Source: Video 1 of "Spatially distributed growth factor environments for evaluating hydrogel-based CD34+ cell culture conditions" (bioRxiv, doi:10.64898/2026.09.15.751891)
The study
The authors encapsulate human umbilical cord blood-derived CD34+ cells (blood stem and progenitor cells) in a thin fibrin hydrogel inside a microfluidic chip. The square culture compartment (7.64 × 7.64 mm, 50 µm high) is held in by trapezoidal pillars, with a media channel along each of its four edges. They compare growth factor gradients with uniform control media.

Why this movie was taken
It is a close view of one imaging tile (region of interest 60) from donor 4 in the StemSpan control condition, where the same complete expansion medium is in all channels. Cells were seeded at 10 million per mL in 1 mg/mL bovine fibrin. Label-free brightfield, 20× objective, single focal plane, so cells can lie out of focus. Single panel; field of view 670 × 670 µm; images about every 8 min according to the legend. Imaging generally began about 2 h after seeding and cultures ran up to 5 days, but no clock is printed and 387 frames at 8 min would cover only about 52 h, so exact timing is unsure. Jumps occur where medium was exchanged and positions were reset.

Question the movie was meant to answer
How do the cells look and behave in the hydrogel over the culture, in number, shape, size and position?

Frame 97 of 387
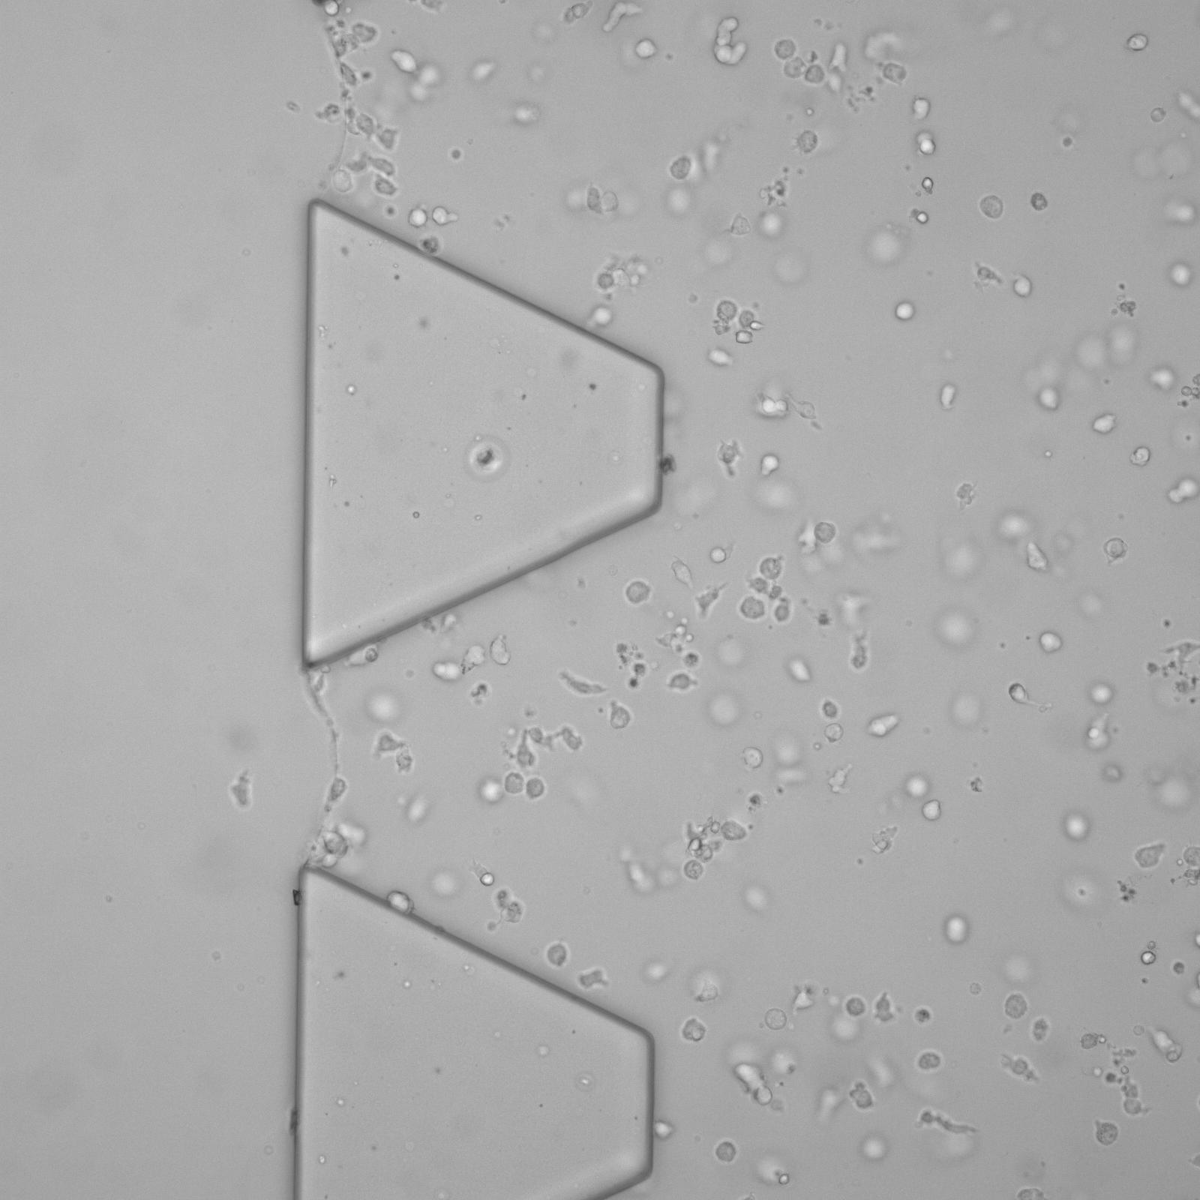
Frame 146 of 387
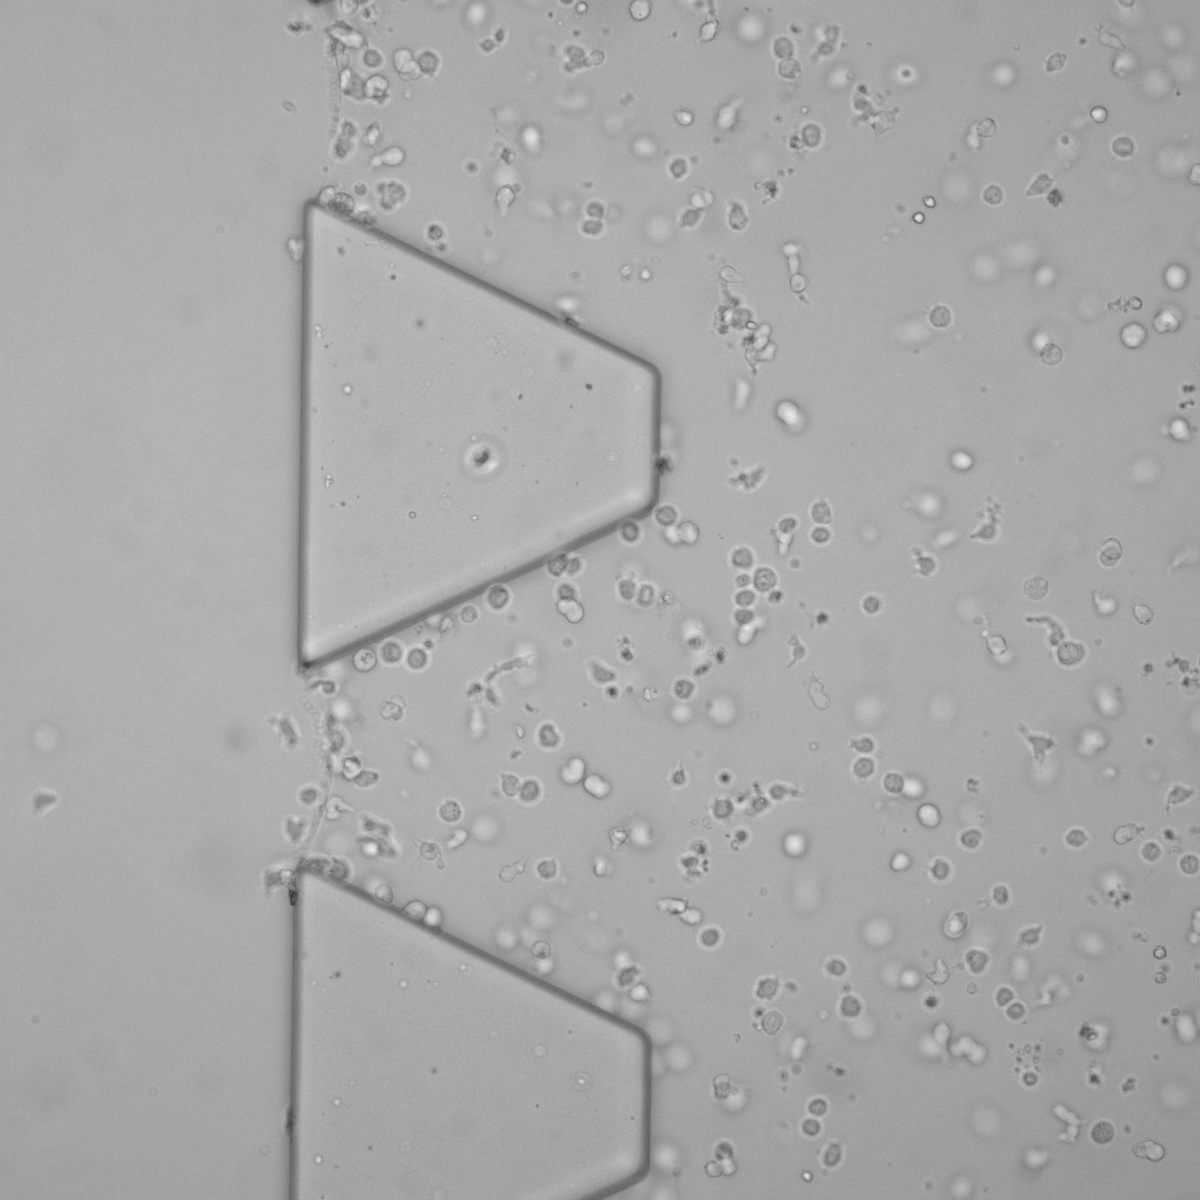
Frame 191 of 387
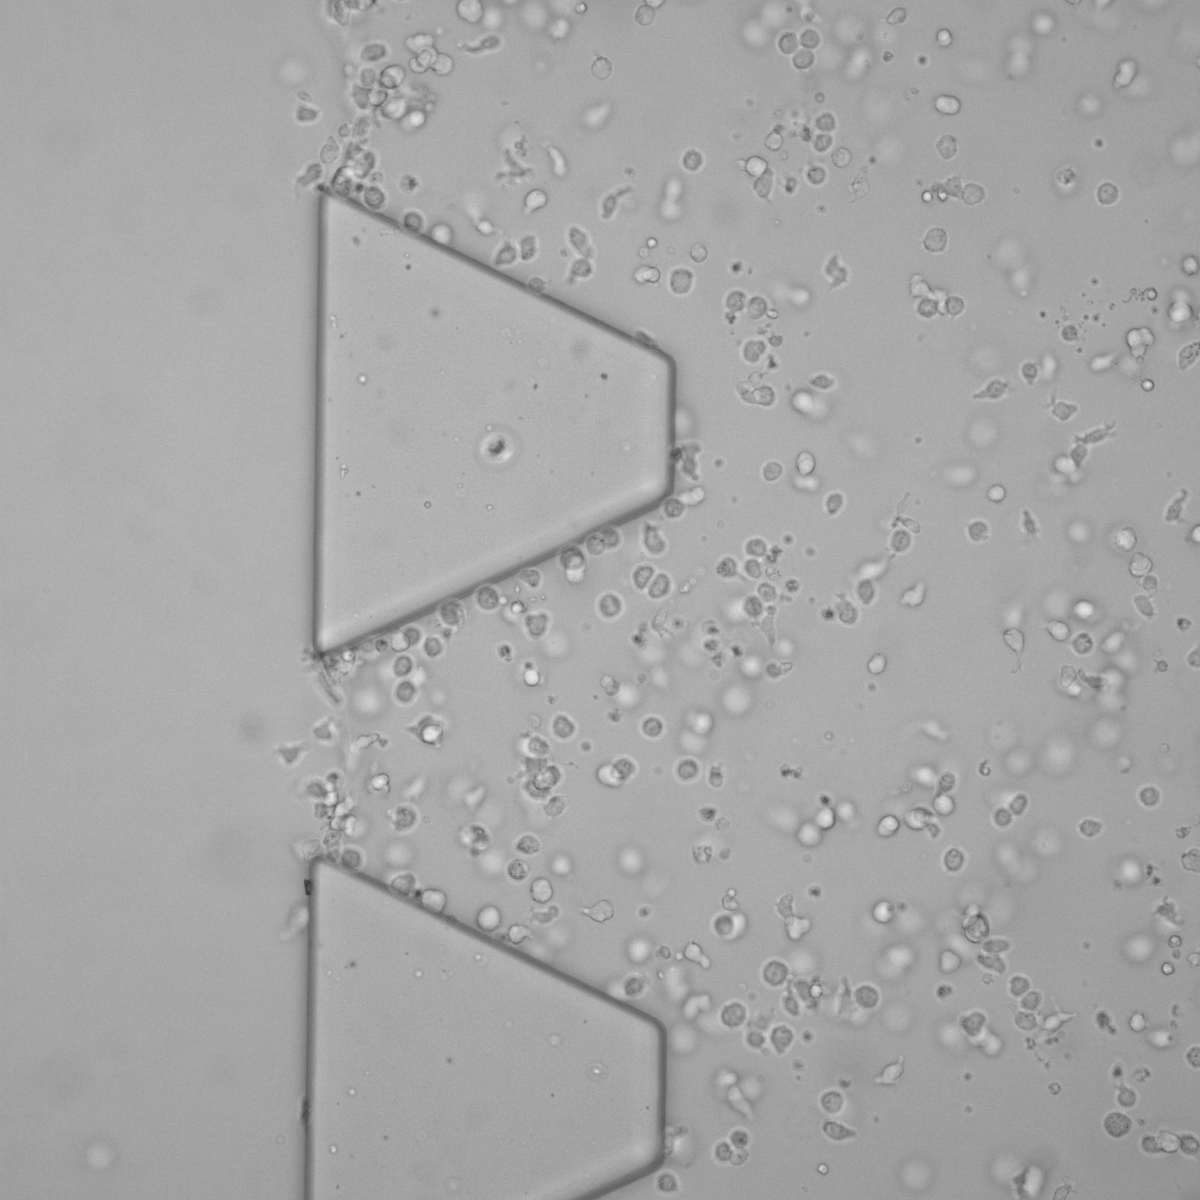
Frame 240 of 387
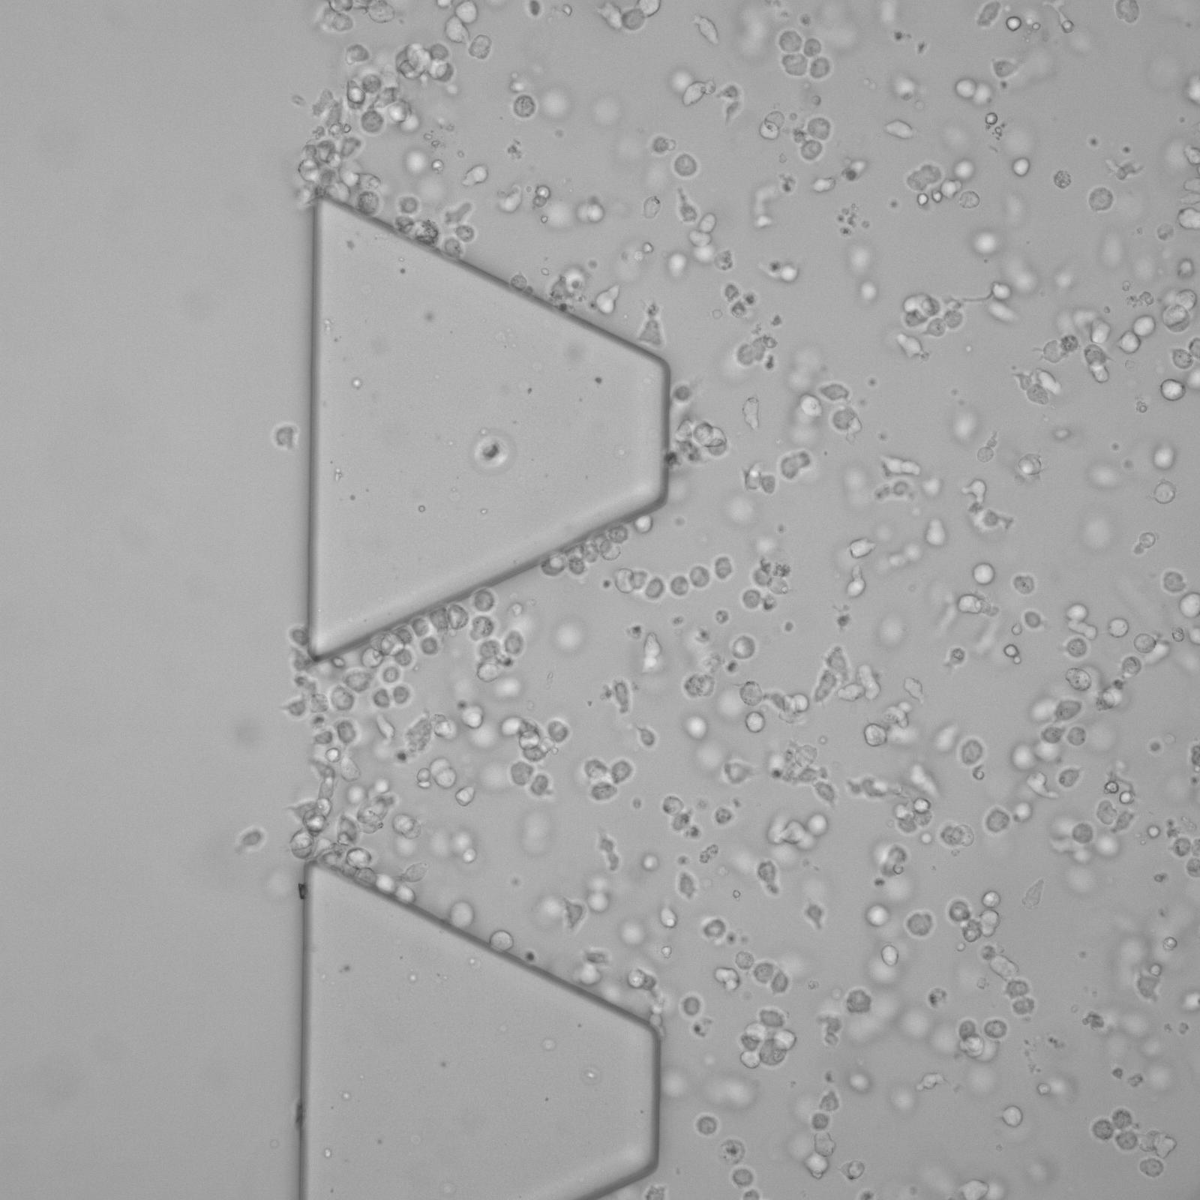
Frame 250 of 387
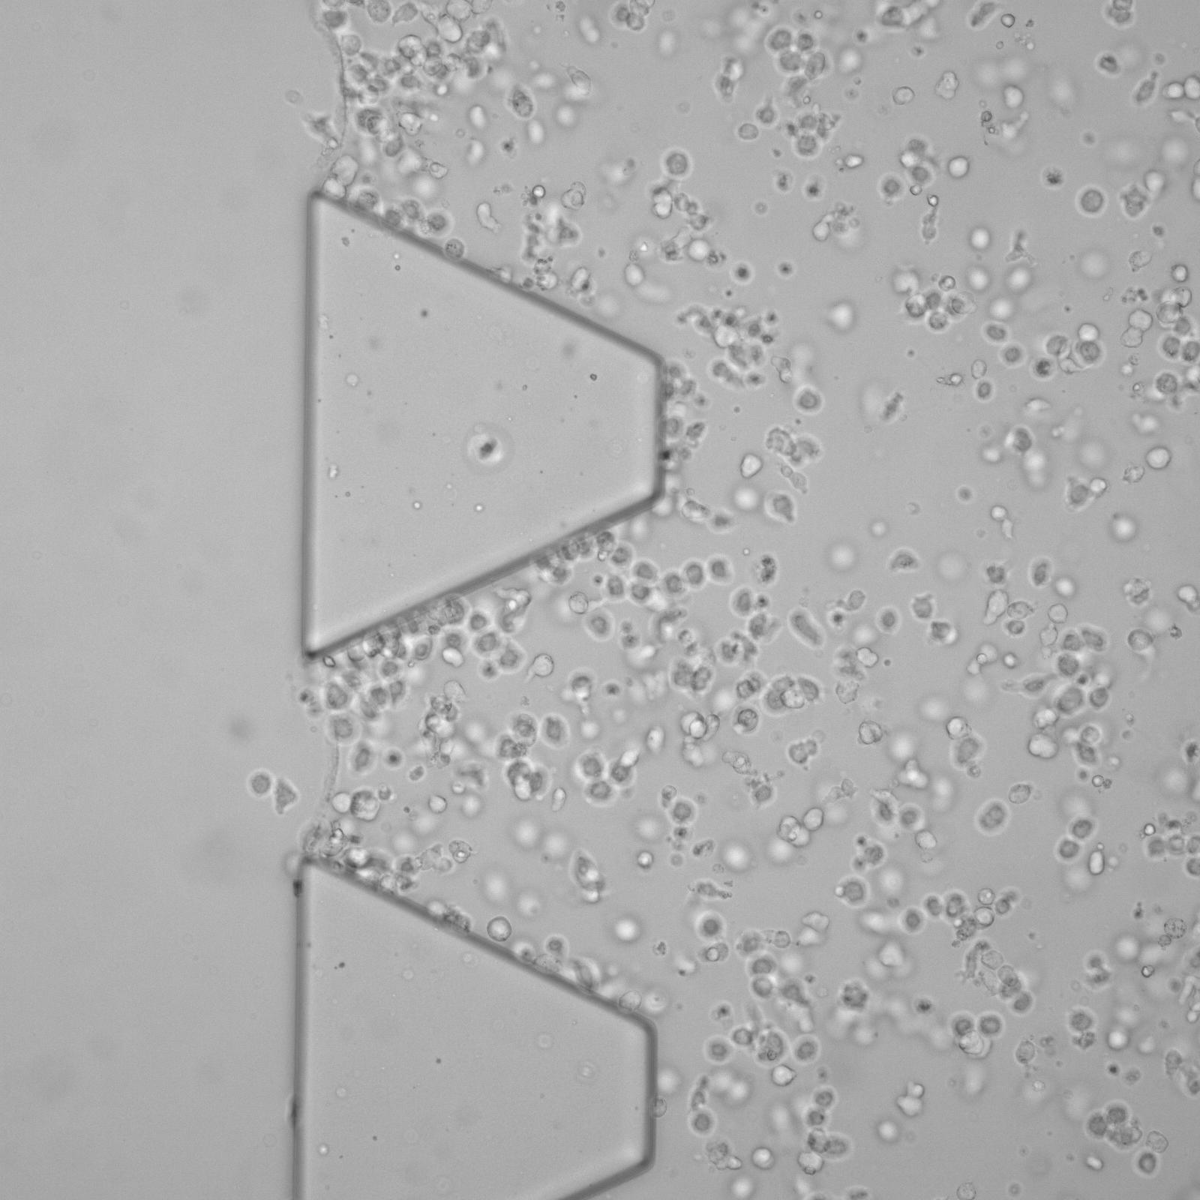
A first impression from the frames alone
Progenitors crowd the gel rim under uniform medium, on the upstream side of the only gel flow seen. Frames: cells line the edge from frame 97 and pack it several deep from about 287 to 387. The only directed transport seen in the gel is a particle band moving inward at frames 118-125. Passive carriage in that direction would move loose cells away from the rim, so it does not easily explain the crowd. Established: haematopoietic progenitors can migrate against flow on some adhesion ligands. Inference: upstream crawling, attraction to nutrients or oxygen, trapping in dense edge fibrin and faster rim division all remain possible. Flow was seen only once and may not persist.

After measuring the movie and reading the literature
Blood progenitors crowd the gel's medium-facing edge
In one imaged field, blood progenitor cells became densest where the gel meets the medium, but the crowd was already there before the one inward flow event seen, so the movie gives no sign that cells crawled upstream.

What is missing comes first: no flow-off or reversed control, no frames through the medium change and no division rate by position exist, so the cause of the crowd is untested.

What is seen: progenitors do crowd the gel's medium-facing edge, in 2 of 2 gaps of one field. The outer 73 um is no denser than the interior before frame 97 and 1.5-1.9 times denser from frame 100, with packed cells late.

The onset matters. Rim counts are 11-15 in frames 84-96 and 28 in frame 97, while the interior goes 148 to 158. That jump is clear in the upper gap (5.1 to 14.0); the lower gap rises later (8.1, 11.2, then 15.0). The 96|97 break is the sharpest in the movie, and the StemSpan overview movie jumps five hours on its clock at nearly the same frame, so this is very probably the first medium change. Division cannot produce such a rise in five hours (inference), so cells moved or were moved. Against a general rule: no step at the second change, and flat edge counts over both changes in the paper (186 to 184, 416 to 415).

The particle band is real: one event, about 56 um per frame inward over frames 119-121, roughly 0.06 um/s at 16 min per frame. It follows the crowd by about 5.6 hours. Rim counts fall from 29 to 18 through it, partly perhaps as counted debris disperses. Measured gap cells move neither with nor against it, +0.19+-0.18 um per frame. So 0 of 1 flow events supports upstream crawling. Later gap cells drift slightly outward (-0.19+-0.05, interior -0.08+-0.04), when no flow is visible. Fast cells and flow during pauses remain unmeasured. Upstream migration of progenitors is known on ICAM-1 under flow, not shown here.

After the step, rim and interior counts rise at similar rates to frame 249 (0.0044, 0.0048 per frame). Counting saturates, and contrast variance allows a 1.4-1.8-fold relative rim gain in that period. Edge-favoured growth with some redistribution and retention is my best reading, at about 55%.

The wider pattern is in the preprint: bright border in Fig. 2B, edge peaks in the Fig. 4 y-profile, and manual counts rising 8.0-fold at the right edge and 4.3-fold centrally in Fig. S3. Its simulation puts more factor at the edges under uniform medium. Against a uniform edge effect, the left side of Video 3 is weak. The text does not discuss the excess. What is left as new is small: a cell-scale rim, its jump in one gap across one medium change, and one inward band at 1 mg/mL fibrin.

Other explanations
These overlap; percentages are for a real contribution.
1. Upstream crawling against inward flow (the first reader's headline): about 3%. Against: 0 of 1 flow events show it: the crowd predates the band by 21 frames (about 5.6 h), rim N falls during it (29 to 18), gap drift is +0.19+-0.18 um/frame. Known HSPC upstream migration is on ICAM-1 under flow. For: small outward gap drift later (-0.19+-0.05, but only about 2 standard errors beyond the interior), with no flow visible then. Flow in the pauses, and fast cells, are untested.
2. Redistribution across the medium change (handling pressure, edge displacement, or attraction to fresh medium): about 55% for the top-gap step. For: timing. Against: 1 of 2 gaps clear, 1 of 2 changes; the paper's edge ROI is flat over 2 of 2 changes (manual 186 to 184, 416 to 415).
3. Trapping at an edge skin: about 25%. For: a visible line that held speckle. Against: cells sit on the channel side too.
4. Focus, debris or count artefact for the whole crowd: about 5%; for part of the step size, about 25%, since focus was reset at the break.
5. Band is only diffusion of debris: about 10%; its rear clears as the peak moves, on three frames.

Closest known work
Nearest opened: the source preprint (10.64898/2026.09.15.751891), same culture, edge-high density plotted and tabulated. Left as new: the cell-scale rim in one field, its jump in one gap across one medium change, and one inward speckle band.
PMC10651737 (opened, passages): review; HSPCs go upstream on ICAM-1 under flow, macrophages against interstitial flow in matrix. Differs: ligand and sustained flow, neither shown here.
PMC7504340 (opened, passages): haematopoietic progenitors in 3D fibrin, stiffness and oxygen varied; passages read show no edge crowding.
PMC13669165 (abstract only): diffusion and consumption make radial oxygen gradients in cell-laden gel; same physics, other cells.
PMC3445465, PMC7617951 (abstracts only): interstitial flow or pressure reshapes solute profiles in gels; other cells.

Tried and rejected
Raw frame differences for breaks: swamped by stage jitter; registration and correlation used instead. First full count script returned nothing. Simple speckle percentile contaminated by cells; masked version used. Late rim counts as proof of equal growth: rejected after the overlay test showed saturation. Full single-cell tracks not attempted (16 min steps, 3D motion); mutual-nearest-neighbour drift with an injected-shift control used. Video 3 heat map for a 73 um rim: too smoothed.

